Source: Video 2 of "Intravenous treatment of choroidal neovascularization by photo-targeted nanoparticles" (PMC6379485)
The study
The authors make nanoparticles carrying a cell-penetrating peptide blocked by a light-removable group, inject them into the blood of mice with laser-induced choroidal neovascularization (CNV), and test whether light on the eye changes where they go and what they do.

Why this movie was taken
It follows injected particles in the living eye. The particles here are NP-AMF, the control without the peptide, labelled with a green fluorescein dye (AMF). The adult female C57BL/6 mouse is anaesthetised, its pupil dilated, and the fundus (back of the eye) filmed with a Micron IV fundus camera. In these experiments four laser burns per eye had been made a week earlier around the optic nerve head, avoiding major retinal vessels; particles went in by tail vein (200 µL, 5 mg/mL). Single view; green is AMF fluorescence. It covers about 4 to 5 min after injection; the printed label reads "1L 4min" and "half aperture". Video 1 covers 1.5 to 3 min. Frame interval and scale are not given.

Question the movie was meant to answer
Where in the fundus is the particle fluorescence during this period, and does its brightness change over time?

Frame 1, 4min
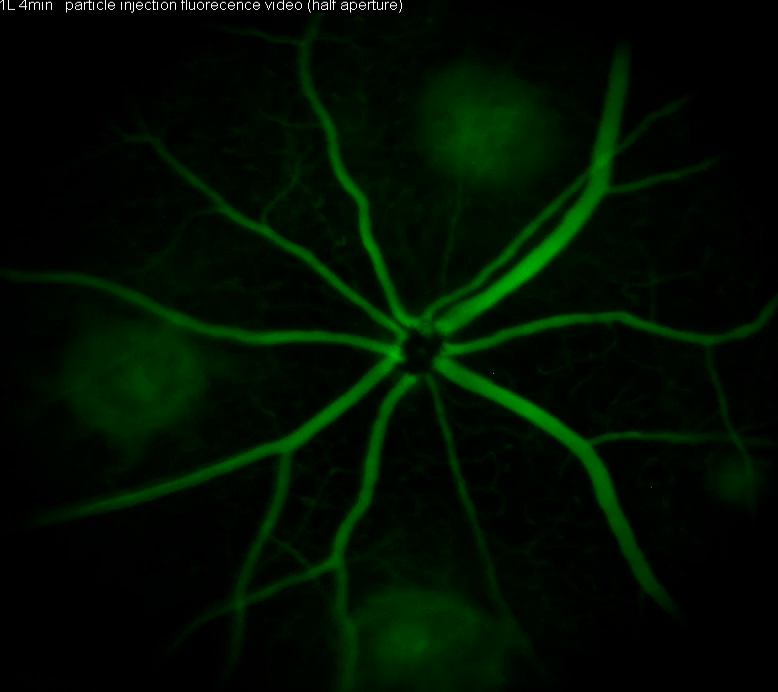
The retina's own circulation is carrying NP-AMF about 4 min after tail-vein injection, and the particles also appear to have reached the laser lesions. Arteries and veins radiate from the optic nerve head, joined by capillary beds. Endothelial tight junctions normally hold plasma solutes inside these vessels, forming the inner blood-retinal barrier. Beneath the retina, the pigment epithelium seals off the leaky, fenestrated choroid, and its melanin, with that of the choroid, hides much of the choroidal fluorescence in this pigmented strain. The laser burns were made to rupture Bruch's membrane, letting choroidal vessels grow inward over the following week.

The trunk vessels are evenly filled with sharp edges, faint capillaries are visible, and the retina between them stays dark, so AMF is largely confined to blood there. Four hazy patches surround the disc, three large and one small, matching the four expected burns. Their blur fits a source deeper than the focused retinal vessels, and some have a brighter core. Each patch could be particles filling new vessels, particles leaking from them, or choroidal blood showing through damaged pigment epithelium; one frame cannot separate these. Without the peptide, NP-AMF tests passive delivery: continued leakage should brighten or spread the patches, whereas particles staying in blood should make them track the vessels.

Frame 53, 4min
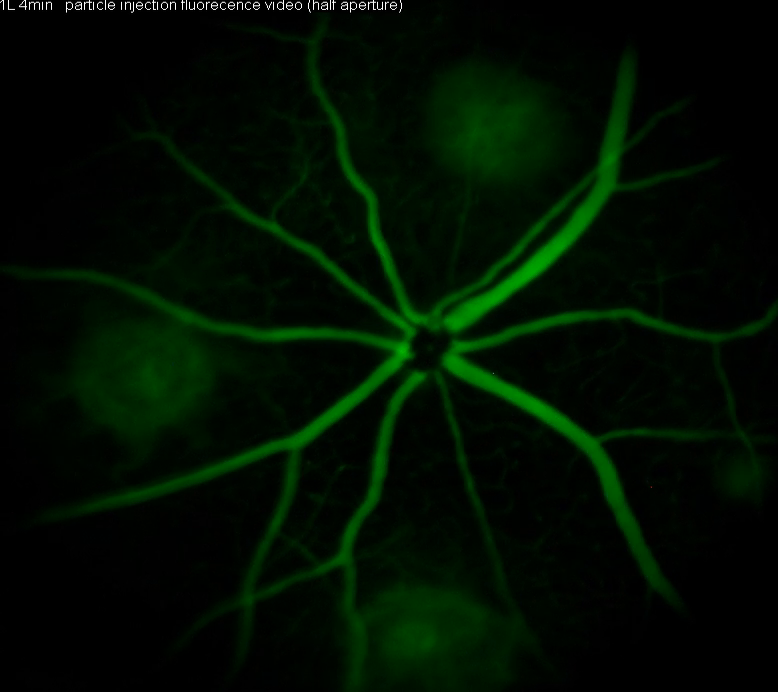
NP-AMF is holding a near-steady distribution between the blood and the lesions. The retinal trunks keep their brightness to within about 1%, so particle clearance from the plasma is too slow to show here. The retina beside them stays dark and the vessel edges stay sharp, as expected if the endothelial barrier remains intact. The only measurable change is a loss of about 2% in the very faint glow between vessels, which is the opposite of what leakage into the retina would give.

The four lesion patches neither brighten nor spread, and their cores persist. This weakens the case for fast leakage, but does not separate slow leakage from particles circulating within new vessels, or from choroidal blood seen through damaged pigment epithelium; entry balanced by exit would look the same. The printed 4min is probably a title rather than a running clock, so it cannot time the interval, but if the film spans its nominal minute this is only some 5 s, probably too short to detect accumulation. Vessels and lesions shift together by a small amount, back and forth, probably from breathing or pulse, so the lesions have not moved within the tissue.

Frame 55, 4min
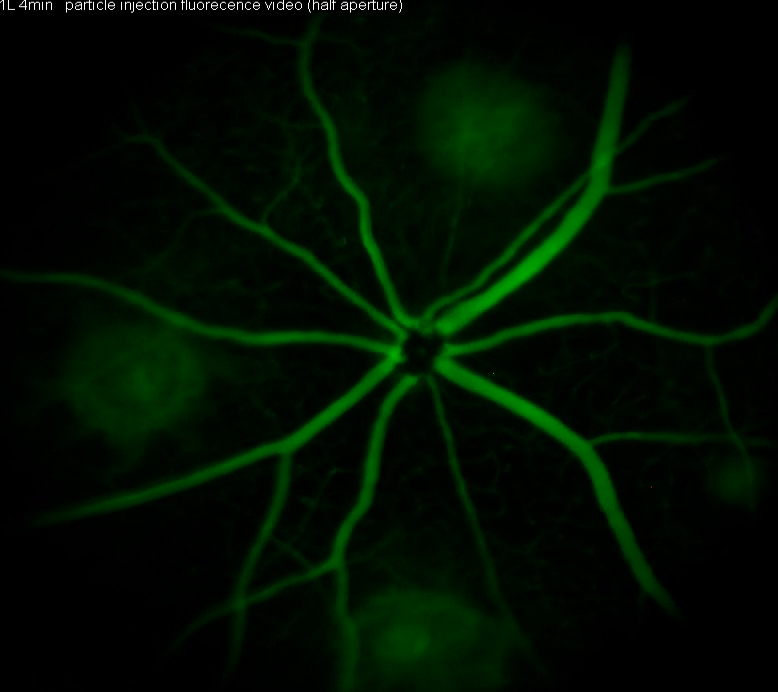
NP-AMF remains in the same compartments, with no visible build-up or loss, but this step spans only two frames and could catch only an abrupt change. The retinal trunks keep their brightness and clean edges, and the fine capillaries are still visible against dark tissue. The blood therefore still holds a similar particle load, and the inner blood-retinal barrier shows no sudden opening.

The lesions also keep their internal pattern: the one below the disc retains its bright core within a fainter halo, and the one to the side still has a core ringed by dimmer tissue. That pattern has been the same since the first frame, which fits fixed anatomy, such as new vessels or gaps in the pigment epithelium over filled choroid, but so short a step adds almost no test of leakage. The fundus shifts sideways as a whole by about half the width of a large trunk, which is eye or head movement and not particle transport.

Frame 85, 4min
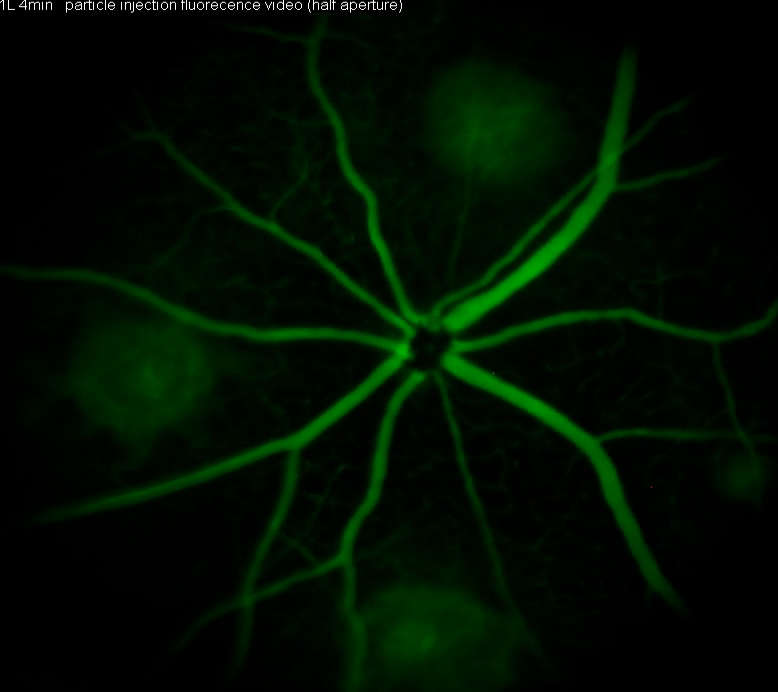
NP-AMF shows no net redistribution over this interval: the retinal trunks and the four lesions keep about the same brightness relative to one another, and no lesion halo widens. The whole fundus shifts together, as expected from eye or head movement.

The optic nerve head gives a further check on leakage. The centre of the disc stays dark while the filled vessels converge around its rim, so particles are not visibly seeping into the nerve tissue from these vessels or from the neighbouring choroid. Trunks running beside the lesions also keep their calibre and fairly crisp edges, so the burns have probably left those retinal vessel walls intact. The lesion signal therefore more likely comes from the choroidal side, although this view cannot tell particles inside new vessels from those already in the surrounding tissue.

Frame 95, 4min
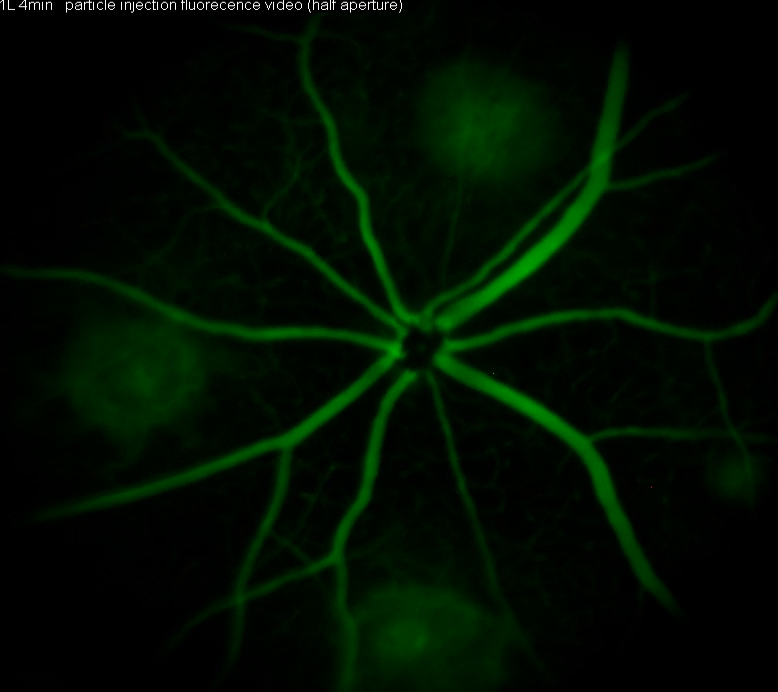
NP-AMF shows no uptake into tissue, and the main event is a jolt of the eye. For two or three frames the trunks look wider and dimmer, then regain their width, clean edges and fine capillaries. Trunks crossing the direction of movement nearly double in apparent width while those running along it broaden much less, so this is motion and not dilation or leakage. It is the strongest blur so far, and the fundus comes to rest around a slightly different position, so a twitch or gasp is more likely than an ordinary breath. Particles that had escaped into tissue would have left a haze around the vessels, and none remains.

After the jolt the trunks and the lesion to the side read a few percent dimmer while the small lesion does not. The eye has changed position under uneven illumination, so this step probably says little about clearance.

The small lesion qualifies the earlier inference of a choroidal source, because a fine retinal branch reaches it. The branch stays in focus across the lesion's flank, and a tapering continuation shows beyond the far edge. It therefore probably passes over the burn. A connection with new vessels, as in the retinal-choroidal anastomoses of a mutant mouse with spontaneous neovascularization [PMC5053493], is not excluded in this en face view.

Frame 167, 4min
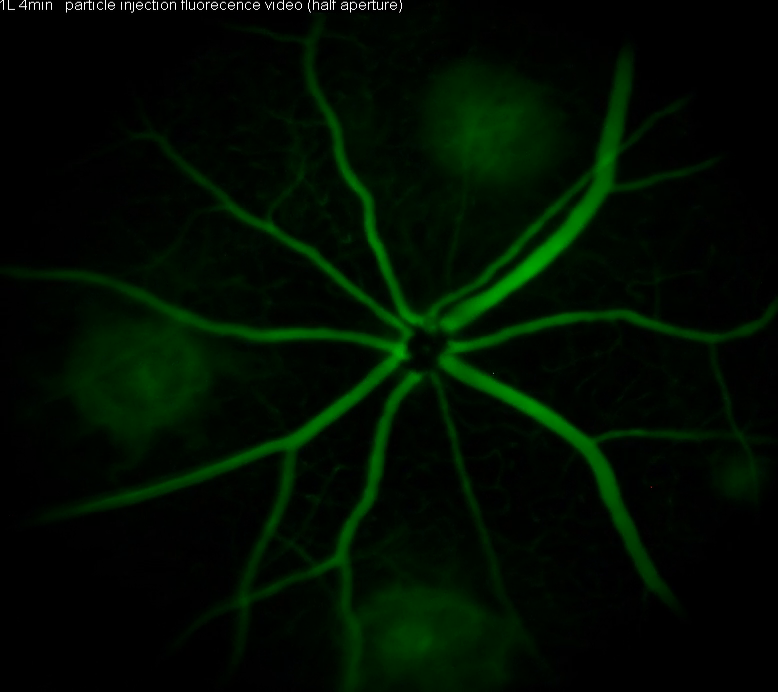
NP-AMF shows no build-up in the lesions, and instead a slight dimming of them. The retinal trunks end with about the same brightness and calibre, while all four lesions lose about 2% and the faint glow between vessels about 4%. The lesions keep their outlines and cores, so nothing is spreading outward. The loss could be slow washout or bleaching of dye in tissue, or fading of the defocused choroidal and tissue glow that lies over everything; it is close to the brief dips in brightness the whole fundus shows, so it is weak evidence alone.

The lesions also remain dimmer than the large retinal vessels, so the particles show no obvious enrichment there. That fits passive delivery without the peptide, but brightness is not concentration here: a trunk holds a thick column of labelled blood, whereas lesion signal comes from deeper, defocused and probably partly pigment-screened tissue.

The small lesion is not unique in meeting a retinal branch, since a faint vessel also runs from the disc into the lesion above it and fine lines emerge from the far edge. Retinal vessels probably pass in front of both burns, so such proximity is weak evidence for a retinal supply.

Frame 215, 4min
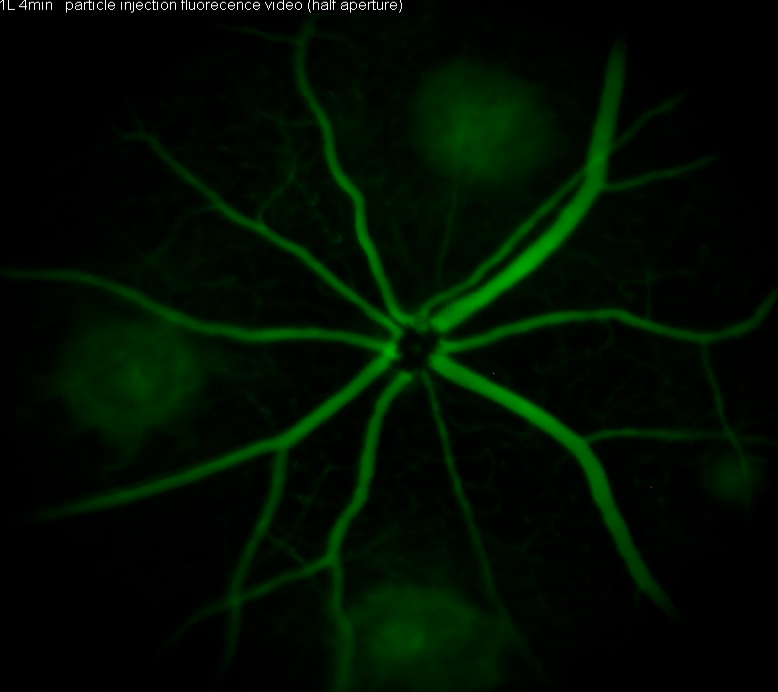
NP-AMF shows no net movement between blood and tissue over this interval. The trunks and lesions keep their relative brightness, the lesion halos do not widen, and the disc centre and the retina between vessels stay dark. The eye shifts back and forth rather than drifting one way, and the vessels blur briefly during one shift before sharpening again, which fits breathing better than leakage.

The vessels also suggest that the particles are well mixed in the blood. A narrow and a wide trunk run side by side from the disc, probably an artery and its vein, and both stay continuously filled, with no dye front or late-filling segment. In fluorescein angiography, arteries fill before veins only during the first passage, so by 4 min the particles have probably recirculated many times. The wider vessel's greater brightness may reflect its deeper blood column. No visible trunk shows a filling gap that would suggest a blockage, though capillary plugging would be hard to see.

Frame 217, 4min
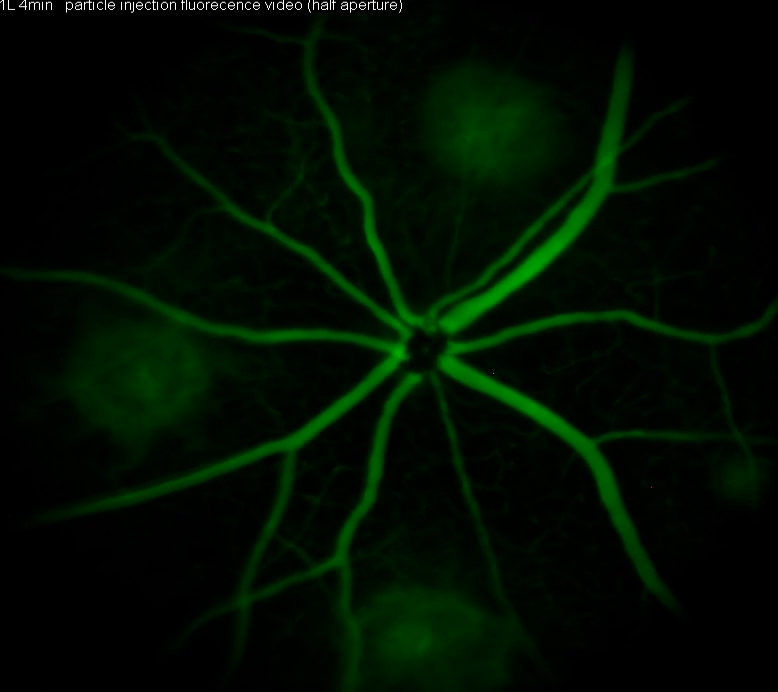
NP-AMF still shows no net movement between blood and tissue: the trunks and the four lesions keep similar brightness and extent, while the retina between them and the disc centre stay dark. Only two frames pass, so this excludes little beyond an abrupt change. The vessels and lesions shift together, so this is again eye or head motion rather than particle transport.

The lesion outlines say a little about leakage because they have not changed since the start. The lesion lying between two trunks keeps a ragged border, with a short projection toward the lower trunk, whereas the lesion above the disc has a smoother edge, and neither has grown outward in the frames so far. Particles diffusing freely outward would tend to soften and extend such a border. Its persistence probably reflects fixed structure, such as irregular new vessels or patchy loss of pigment epithelium, but particles already trapped in scarred tissue could look the same.

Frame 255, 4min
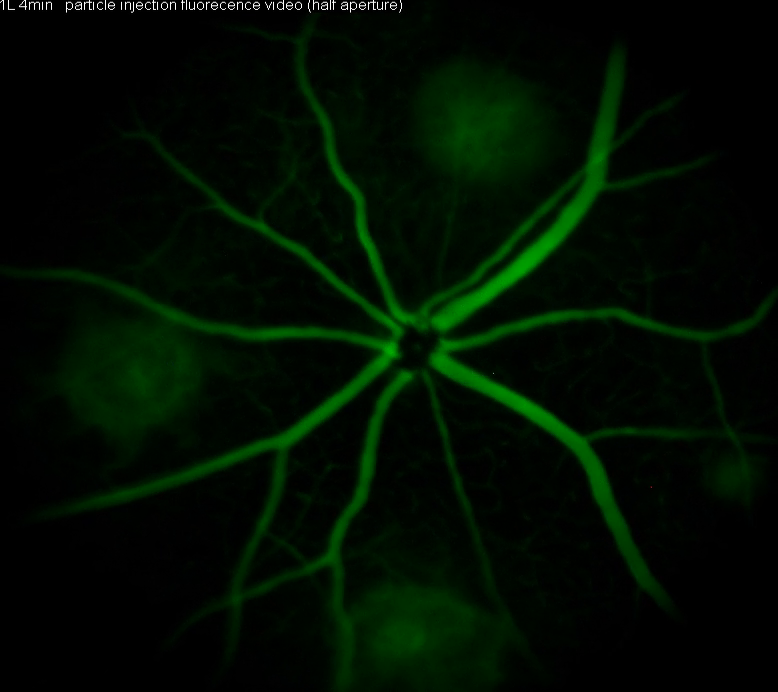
NP-AMF again shows no net exchange between blood and tissue. The trunks, the lesions and the dark retina between vessels keep their relative brightness, and vessels and lesions shift together with the eye. Over this short interval, any clearance from plasma or build-up in the lesions is too small to see.

The lesions remain unequal: three stay broad, while the one at the edge of the field stays small and faint. If all were filling from the same blood at different rates, the slower ones might be expected to catch up, but none does here. The difference therefore probably reflects how much tissue each burn damaged or how many new vessels grew. In laser CNV generally, burns vary in whether they fully rupture Bruch's membrane and in how large a lesion follows. The small lesion's dimness may also come partly from weaker illumination at the edge of the field, so brightness alone does not show that it takes up fewer particles.

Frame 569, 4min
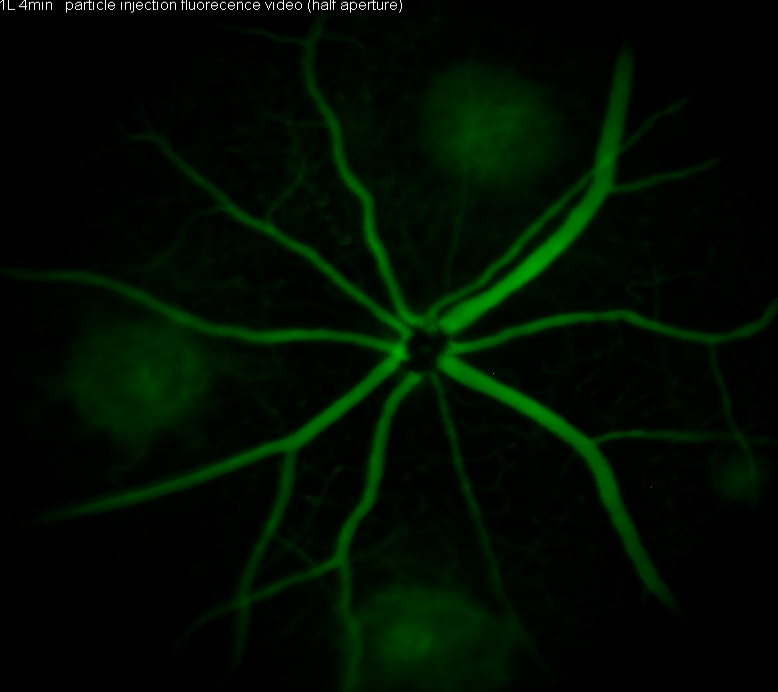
NP-AMF fluorescence fades slowly over this long interval, and nothing accumulates in the lesions. The retinal trunks lose only about 3%, but the lesion above the disc and the small one lose about 8 to 9%, the one to the side about 6%, and the very faint glow between vessels about 13%. The lesion below the disc loses no more than the trunks, and its bright core stands out as before. No lesion border spreads. Vessels and lesions move sideways together, so the eye or head moved.

Particles leaking continuously into tissue should have raised the lesions relative to the blood, and three of the four fall instead. Flowing blood keeps replacing dye exposed to the excitation light, whereas particles lodged in tissue, or natural tissue fluorescence, could bleach. Washout of particles from lesions, or fading of defocused choroidal haze that adds more to dim regions than to bright trunks, would look similar. Haze accounts for much of the fall in the side lesion but not in the one above the disc. The unevenness argues against a lamp or gain change as the whole cause, although shifts in illumination as the eye moves could contribute. The movie does not settle where in the lesions the particles are.

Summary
About 4 min after injection, NP-AMF fills the retinal circulation and labels four deeper, hazy lesions around the optic nerve head, matching the expected burns. The printed "4min" never advances and is a title, as is the fixed "1min 30s" in the companion movie of this eye, so events cannot be timed within the nominal 4 to 5 min window. From first to last frame, the trunks stay evenly filled and capillaries stay faintly visible. The retina between them and the disc centre stay dark, as expected if the inner blood-retinal barrier retains particles.

Known laser CNV biology offers a route into the lesions: burns breach Bruch's membrane and damage the pigment epithelium, and new choroidal vessels grow through. Particles could be circulating in those vessels, leaking from them, or showing through from the choroid. The lesions keep their borders and cores and slowly dim rather than brighten, so fast ongoing leakage is unlikely, but earlier leakage, or slow leakage masked by bleaching, remains possible. Whole-fundus shifts recur every three or four frames, probably with breathing or pulse, and one brief jolt blurs the vessels; neither is particle transport.

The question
Particle fluorescence is in the retinal vessels and four lesion patches, with little in the intervening retina or disc centre. Its brightness changes, but gradually enough to miss by eye. From start to end, the trunks lose about 5 to 7%, the lesion below the disc about 5%, the other three lesions about 10 to 13%, and the faint glow between vessels about 22%. No lesion spreads. The companion movie of 1.5 to 3 min shows a steeper fall: about 19% in trunks, 19 to 33% in lesions and 68% between vessels. So the fall slows later. Clearance from blood, bleaching and fading tissue glow would all fit, and the uncalibrated signal cannot apportion them. The movie therefore answers clearly where the fluorescence is across the fundus and that it declines slightly, with no accumulation in the lesions. Depth is unresolved, and it cannot show what the peptide or light would do without matched comparison movies.

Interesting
Two large lesions keep a bright core within a dimmer surround, and the core below the disc hardly fades while its surround loses about a tenth. This could mark a vessel tuft fed by flowing blood, trapped particles or a pigment-epithelium gap. The pattern is clear, its cause uncertain. In rats, burns without new vessels were dark in fluorescein angiography (PMC4449229), which makes perfused new vessels plausible here. OCT angiography followed by flat mounts stained for endothelium and pigment epithelium would separate these.

Fine retinal vessels meet the small lesion and the one above the disc, and fine vessels reappear at their far edges. They probably pass over the burns, although they could also feed retinal-choroidal anastomoses. I am confident of the crossing but doubtful of a connection. Depth-resolved angiography or confocal sections could trace them.

The faint glow between vessels fades faster than blood or lesions in both movies. Bleaching of natural tissue fluorescence and falling choroidal signal are both possible, and I cannot choose between them. Filming an uninjected eye under the same light, or shuttering the light between brief exposures, would separate bleaching from clearance.

